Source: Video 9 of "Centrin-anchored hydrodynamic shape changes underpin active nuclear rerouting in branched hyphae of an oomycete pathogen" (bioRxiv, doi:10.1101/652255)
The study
The authors make fluorescent reporter strains of Phytophthora palmivora, a filamentous oomycete with many nuclei sharing undivided (aseptate) hyphae, and use time-lapse confocal microscopy to follow its nuclei during cyst germination, plant infection and growth in culture.

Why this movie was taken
It belongs to the part of the study that labels centrosomes together with nuclei. The transgenic strain is LILI-NT-Ce, growing without a plant on V8 agar; no drug treatment is stated. Nuclei carry nuclear-localized mTFP1 (cyan). Centrin2, a centriole protein used as the centrosome marker, is fused to mCitrine (small yellow dots). Both are overlaid on a grey transmitted-light-like image of the hyphae. There is one panel, a horizontal strip on a black background, after an opening title card. Frames are 3 s apart; frame number and time are printed, and the last frame reads 42 s. Scale bar 20 µm.

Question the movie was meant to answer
Where is the Centrin2 label on each nucleus, and how does its position relate to the nucleus's shape and movement?

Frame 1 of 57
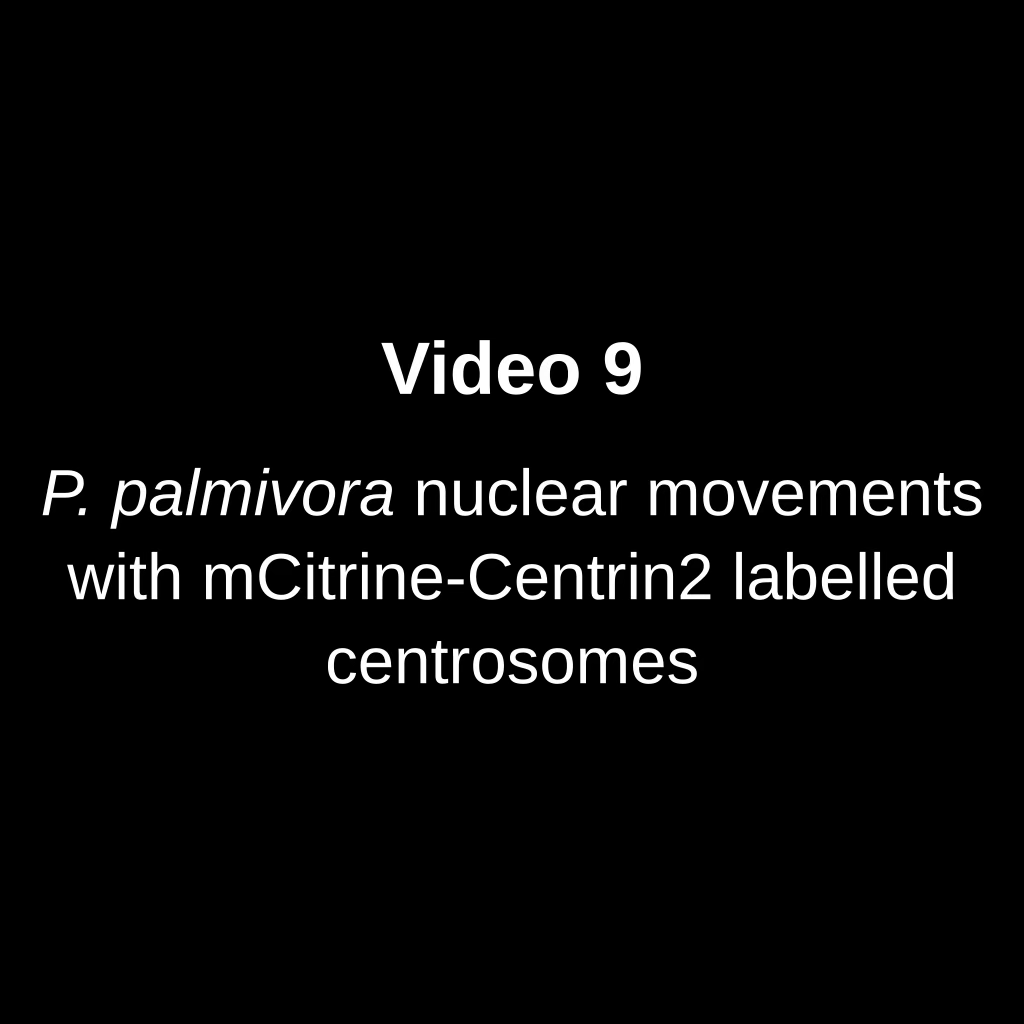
Phytophthora palmivora grows as hyphae, tubes that extend at their tips and are not divided by cross-walls, so many nuclei share one continuous cytoplasm. As the tip advances, nuclei have to be distributed along the tube, and they can be carried by bulk cytoplasmic flow, pulled or pushed by microtubules and their motors, or moved by actin-based forces. Most true fungi organise microtubules from spindle pole bodies, but oomycetes keep centrioles (listed for Phytophthora infestans in PMC3038932). Centrin2 is a centriole protein, so mCitrine-Centrin2 should mark the microtubule-organising site beside each nucleus, while nuclear-localized mTFP1 fills each nucleus and reveals its outline.

Together the two markers test how force reaches the nucleus. If microtubules tow the nucleus through the centrosome, the nucleus should taper toward the Centrin2 dot and the dot should lead. If they hold it back against a flow, it should still taper toward the dot, but the dot should trail. If nuclei simply drift with the cytoplasm, the dot's position should bear little relation to direction. Three-second sampling suits rapid movement and shape change, but 42 s is too short to follow a division cycle.

Only the title card is present, so no hypha, nucleus or centrosome can be assessed yet, and the starting state of the system remains unknown.

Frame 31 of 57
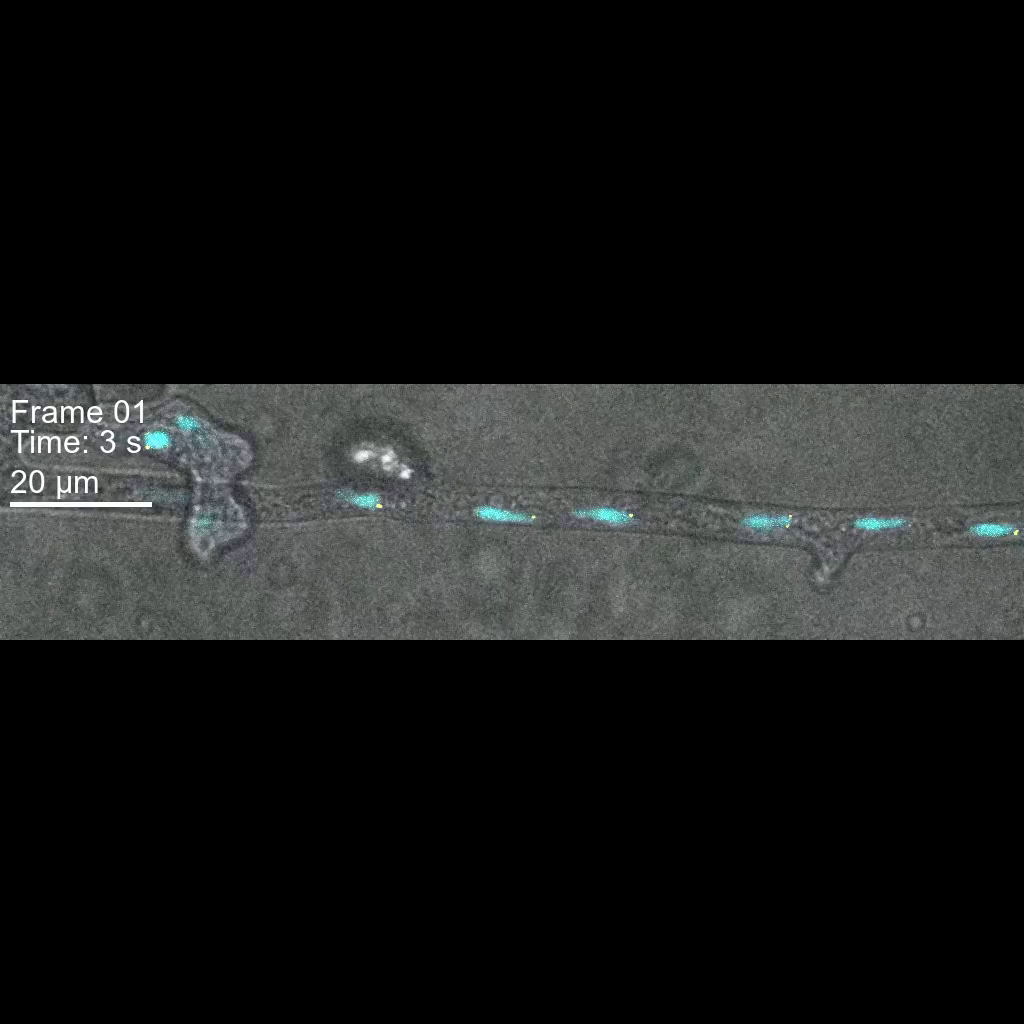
The nuclei in this hypha share one polarity: six spindle-shaped nuclei, each about 5-9 µm long, lie in single file along the tube, and each has Centrin2 at or just beyond the same end, though the fifth dot is faint. Drift alone would not obviously align the centrosomes like this, so an oriented pull, probably by microtubule motors acting through the centrosome, is a good candidate. Flow could also line nuclei up if the centrosome and its microtubules catch the current.

Shape gives mixed support. The second nucleus narrows into its Centrin2 dot, as expected if force enters there, but the third is broad near its dot and draws out a thin tail at the opposite end, where no centrosome is seen. The fourth seems to carry two close dots, possibly a centriole pair or duplicated centrosomes. In the irregular swollen structure beside the hypha, a rounder nucleus has Centrin2 at its edge, so attachment does not require elongation.

This is the first time point, so neither movement nor the direction of the tip is known.

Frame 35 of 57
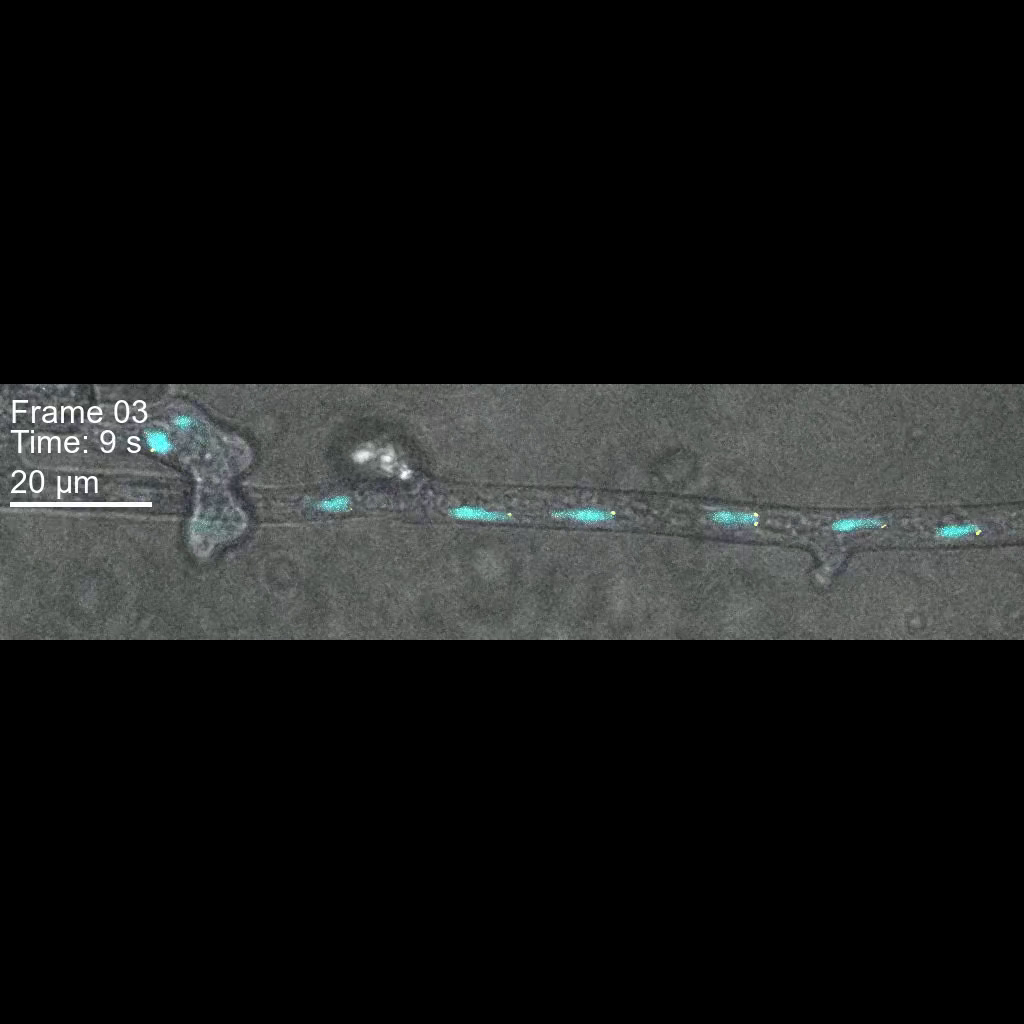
The nuclei are travelling with their centrosomes at the rear, in a cytoplasm that streams the same way. All six move along the hypha toward the swollen structure, away from their Centrin2 ends, by about 3-5 µm in 6 s (roughly 0.5-0.85 µm/s), while the hyphal wall and side branch stay put. Granules in the cytoplasm between them move in the same direction at about 0.7 µm/s in mid-hypha, so bulk flow can account for most of this transport. The centrosome is therefore not towing the nucleus forward. Its microtubules could still act backward against the stream, as a drag or tether; a motor pulling elsewhere on the envelope is also possible.

The fifth nucleus fits a rear load: its bulk leads and a narrow neck stretches back to Centrin2. The third nucleus's thin tail points forward, so rear load does not explain every shape. Speeds differ nearly twofold across the row and the spacing shifts, so the nuclei are not locked into one rigid stream. The fourth keeps two dots, and the nuclei in the swollen structure barely move.

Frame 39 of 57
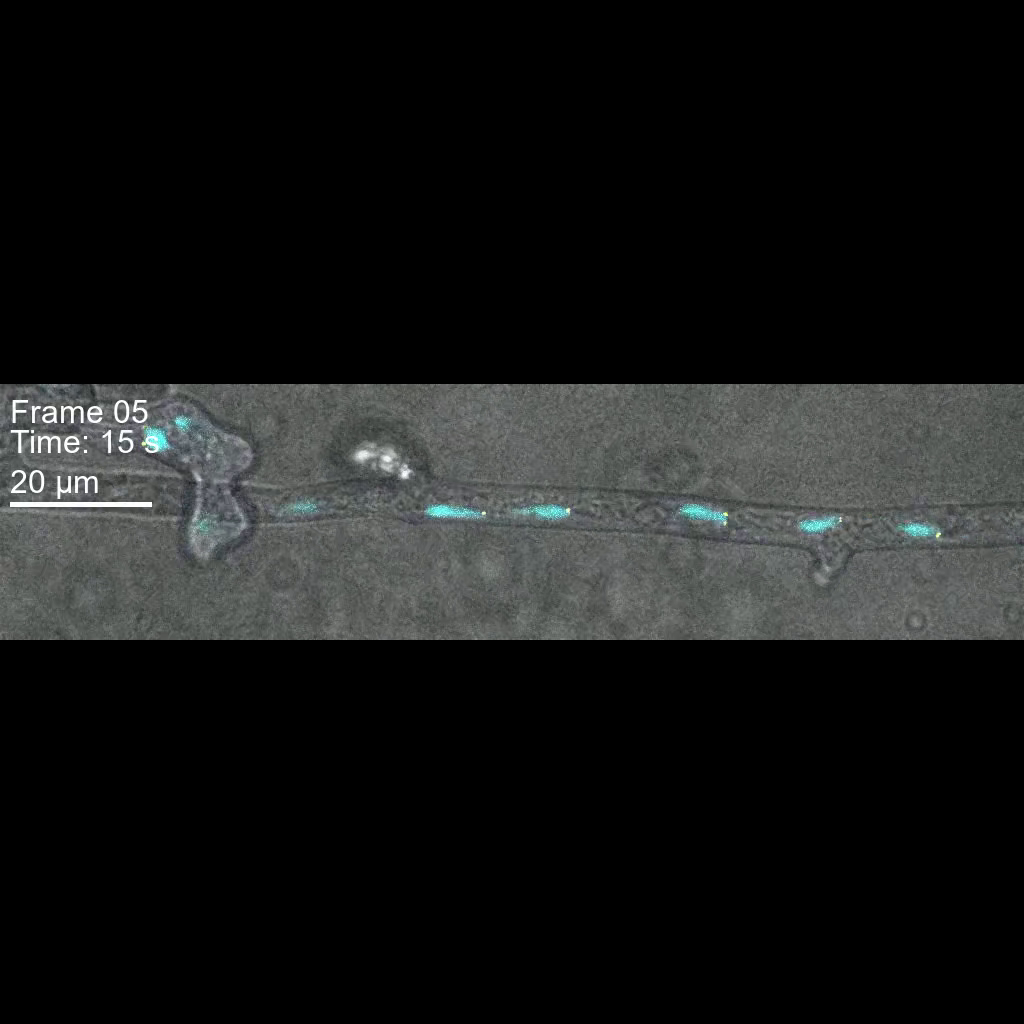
The nuclei keep streaming the same way, centrosomes still at the rear where they can be seen, by about 3.5-6 µm in 6 s (roughly 0.6-1 µm/s), with cytoplasmic granules between them moving alongside at about 0.9 µm/s. The most telling change is in the fifth nucleus: its neck has shortened as the Centrin2 end caught up with the leading end, taking the nucleus from about 7.5 to 6 µm, mostly in the first 3 s. Over that step its Centrin2 end advances about 3.5 µm, somewhat faster than the stream, so the rear attachment is not a fixed anchor and flow alone does not explain the catch-up. Probably the stretched nucleus recoils when an intermittent drag drops; microtubules from the centrosome catching and slipping could do this.

The third nucleus also shortens and gains on the slower second, while the fourth lags behind. Such individual rates suggest that shared flow is modified by local drag or motors on each nucleus. The fourth keeps two dots about 1.4 µm apart, and the fifth and sixth also show what look like close pairs; centriole pairs and duplicated centrosomes both remain possible. The first nucleus has dimmed, probably by leaving focus, and its centrosome cannot be followed.

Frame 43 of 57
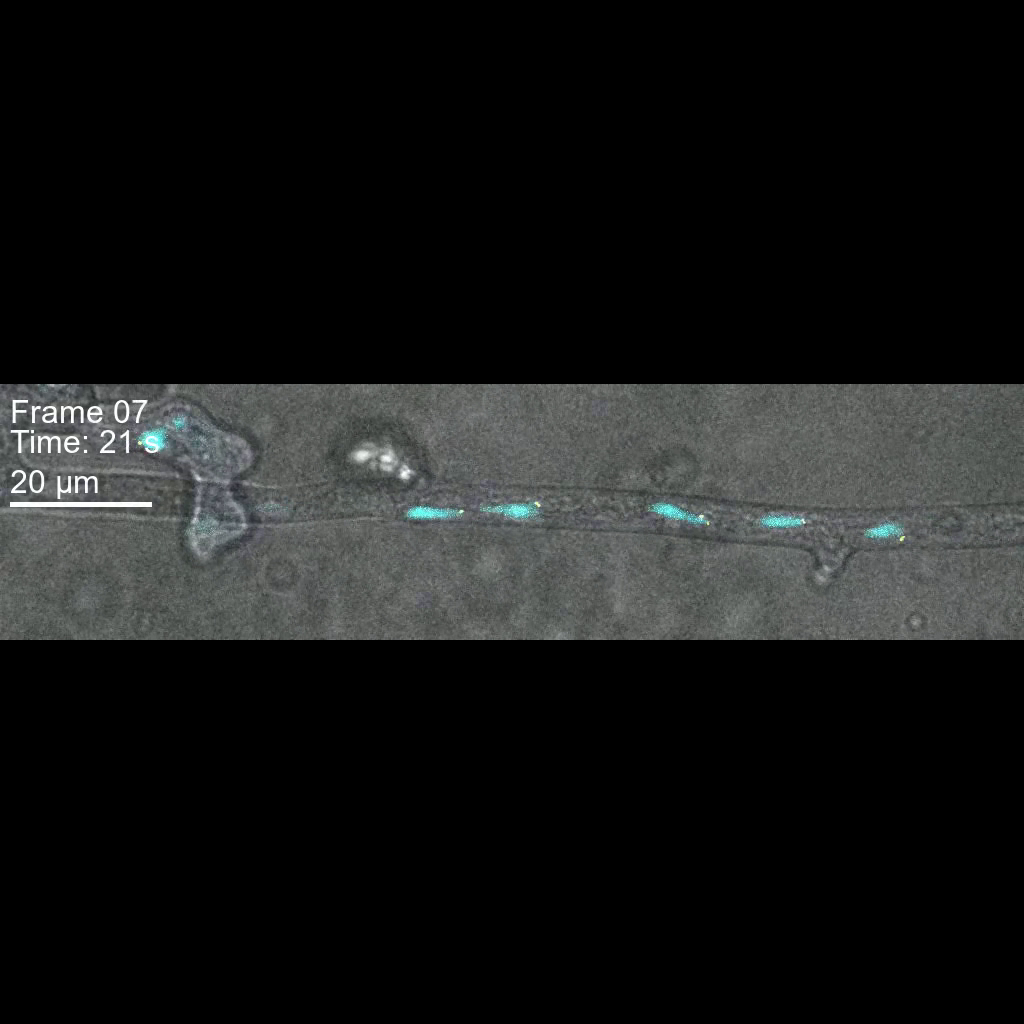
The hypha's nuclei keep streaming with Centrin2 at the rear, but the stretched nucleus is now the fourth. Its leading end advances about 4 µm in 6 s while its centrosome end advances only about 3 µm, so the nucleus lengthens from about 6.5 to 8 µm and its broad rear becomes a narrow neck. Its two Centrin2 dots, first side by side across the hypha, end up roughly in line with that neck, as if the pair had been turned by a rearward load. Together with the fifth nucleus's earlier recoil, this strengthens the idea of a transient drag at the centrosome, probably from microtubules catching on the cortex or slower cytoplasm.

The fifth and sixth nuclei move faster (about 0.8-0.9 µm/s) without stretching, and the fifth closes on the fourth. The third's Centrin2 shifts to one side of its rear, while the sixth's lies toward the opposite wall, so each centrosome probably experiences its own local forces. The third still tapers forward, which rear drag does not explain.

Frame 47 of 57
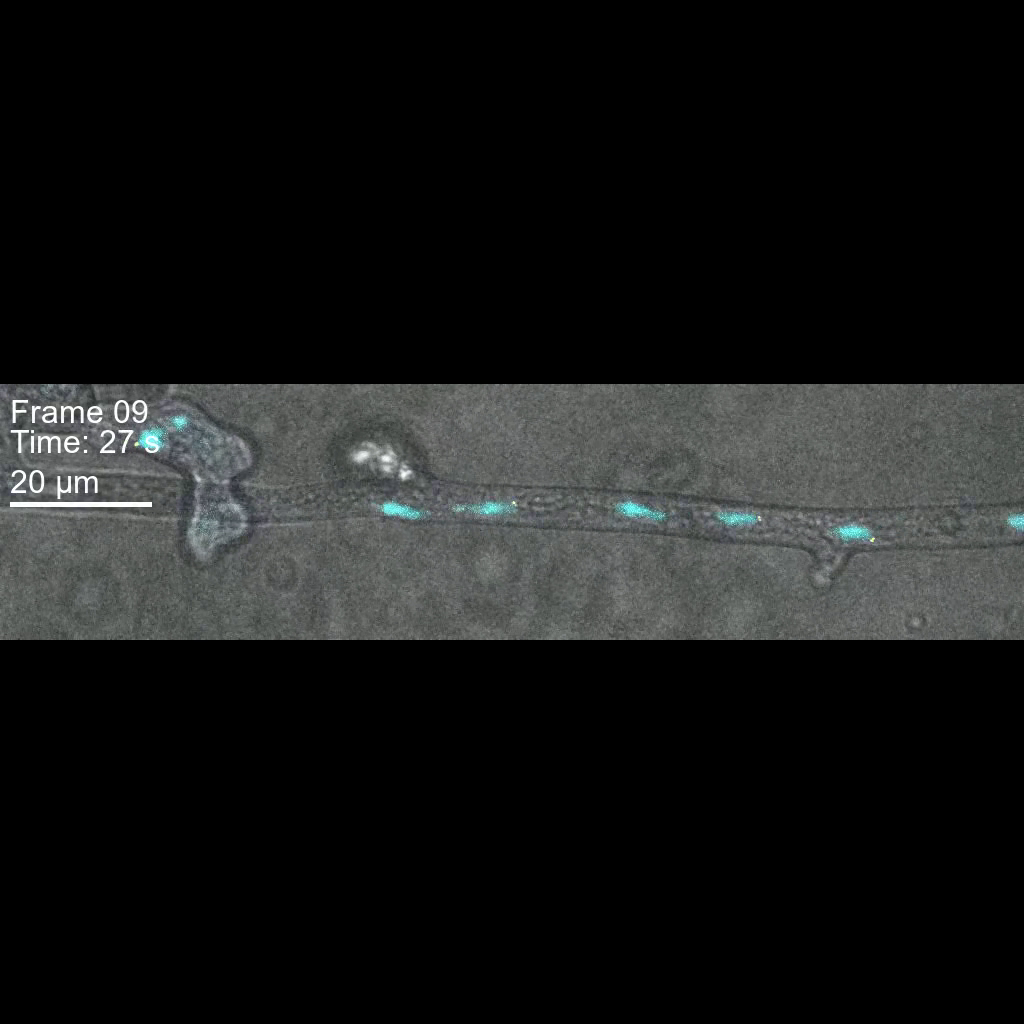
The row keeps streaming with Centrin2 at the rear wherever it is detectable, and the fourth nucleus is now recovering from its stretch. Its rear end advances about 6 µm in 6 s while its front advances about 5 µm, shortening it from roughly 8 to 7 µm, though a narrow neck remains. With the fifth nucleus's earlier recoil, this supports a rear load that comes and goes, against an elastic nucleus. The fourth's centrosome is no longer detectable, probably out of focus, so its release cannot be seen directly.

The second nucleus recovers in the same way, shortening by about 1 µm to roughly 6-7 µm. Its rear advances about 5 µm and its front nearly 4 µm, and the front moves faster than in the previous 6 s (about 0.6 against 0.4 µm/s), as expected when a load behind it drops. Its Centrin2 then fades from view. The fifth is fastest, about 1 µm/s, somewhat ahead of the granules' roughly 0.8 µm/s, and does not stretch, so speed alone does not set shape. The third keeps its forward tail, still hinting at a force away from the centrosome.

The sixth reaches the side-branch mouth but has not turned into it. A seventh nucleus enters from upstream, suggesting that the transport extends beyond this stretch; the swollen structure's nuclei hardly shift.

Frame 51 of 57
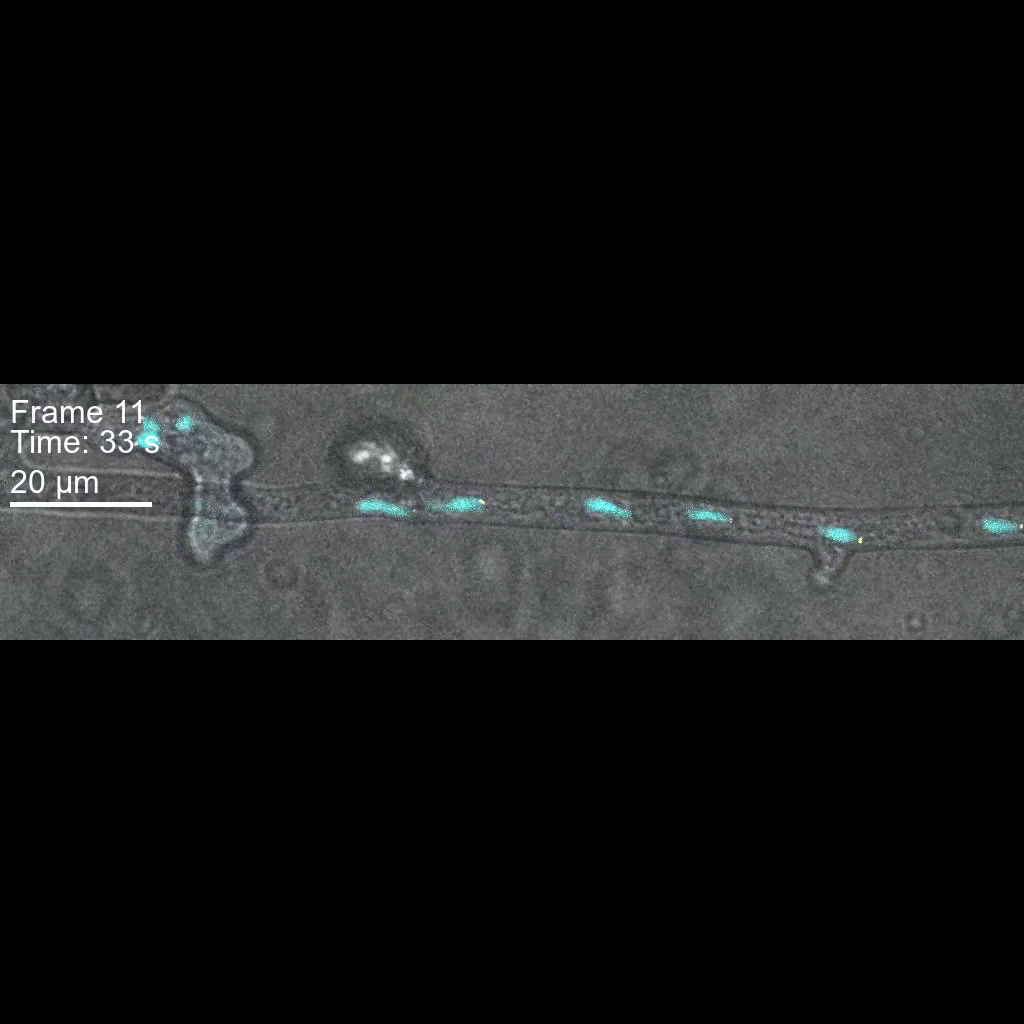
The nuclei keep streaming with Centrin2 at the rear, but local conditions now separate braking from stretching. At the side-branch mouth, the sixth nucleus slows to about 0.3 µm/s from the 0.8-0.9 µm/s seen earlier, while its neighbours move at about 0.6-0.8 µm/s and granules in mid-hypha still stream at about 0.75 µm/s. It and its centrosome slow together without lengthening. The sixth lies on the branch side of the hypha, so slower cytoplasm near the wall and opening, or contact with the wall, could hold back the whole nucleus; a tether at the centrosome alone should stretch it.

The second nucleus does stretch, by about 1 µm: its front advances just over 3 µm but its rear only about 2 µm, and a faint Centrin2 dot reappears at the drawn-out rear. This fits returning centrosomal drag, as in the fourth and fifth, and the third nucleus closes in behind it. The fourth continues to shorten.

The seventh nucleus, now wholly visible, also carries Centrin2 behind, extending the shared polarity upstream. In the swollen structure, a second nuclear outline appears against the larger nucleus, either a neighbour coming into focus or a lobe; nothing here shows a division.

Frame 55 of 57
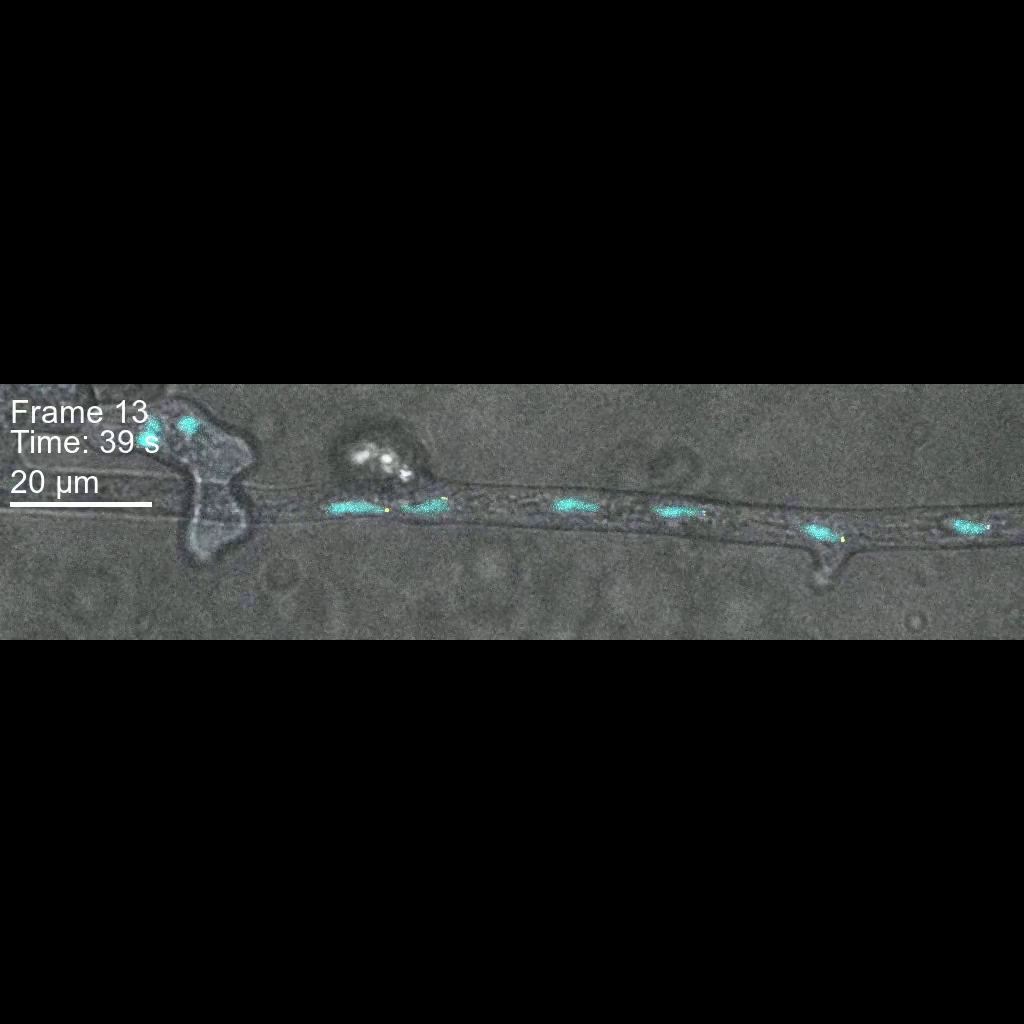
The nuclei keep streaming with Centrin2 at the rear wherever it is visible, and stretching now passes to the fifth nucleus. Its front advances about 5 µm in 6 s but its centrosome only about 4 µm, lengthening it from roughly 6 to 7.5 µm, mostly in the first 3 s. The same nucleus recoiled earlier, so rearward load probably returns repeatedly to one nucleus, as expected if its microtubules catch and slip. The second, still about 8-9 µm long, keeps its centrosome at the drawn-out rear.

The third appears to do the reverse: its rear advances about 5 µm and its front about 4 µm, taking it from 8 to 7 µm. It also dims, so part of its faint forward tail may simply have left focus. Otherwise, either rear load has dropped or something ahead slows its front. Its Centrin2 sits at one side of the rear.

The sixth is still crossing the side-branch mouth and does not turn into it. Its centrosome first almost stalls (about 0.2 µm/s) and is left just behind the nuclear outline, then catches up at about 0.6 µm/s, so the slowdown was temporary rather than capture and some load does act at its centrosome. The fourth travels with little change in length.

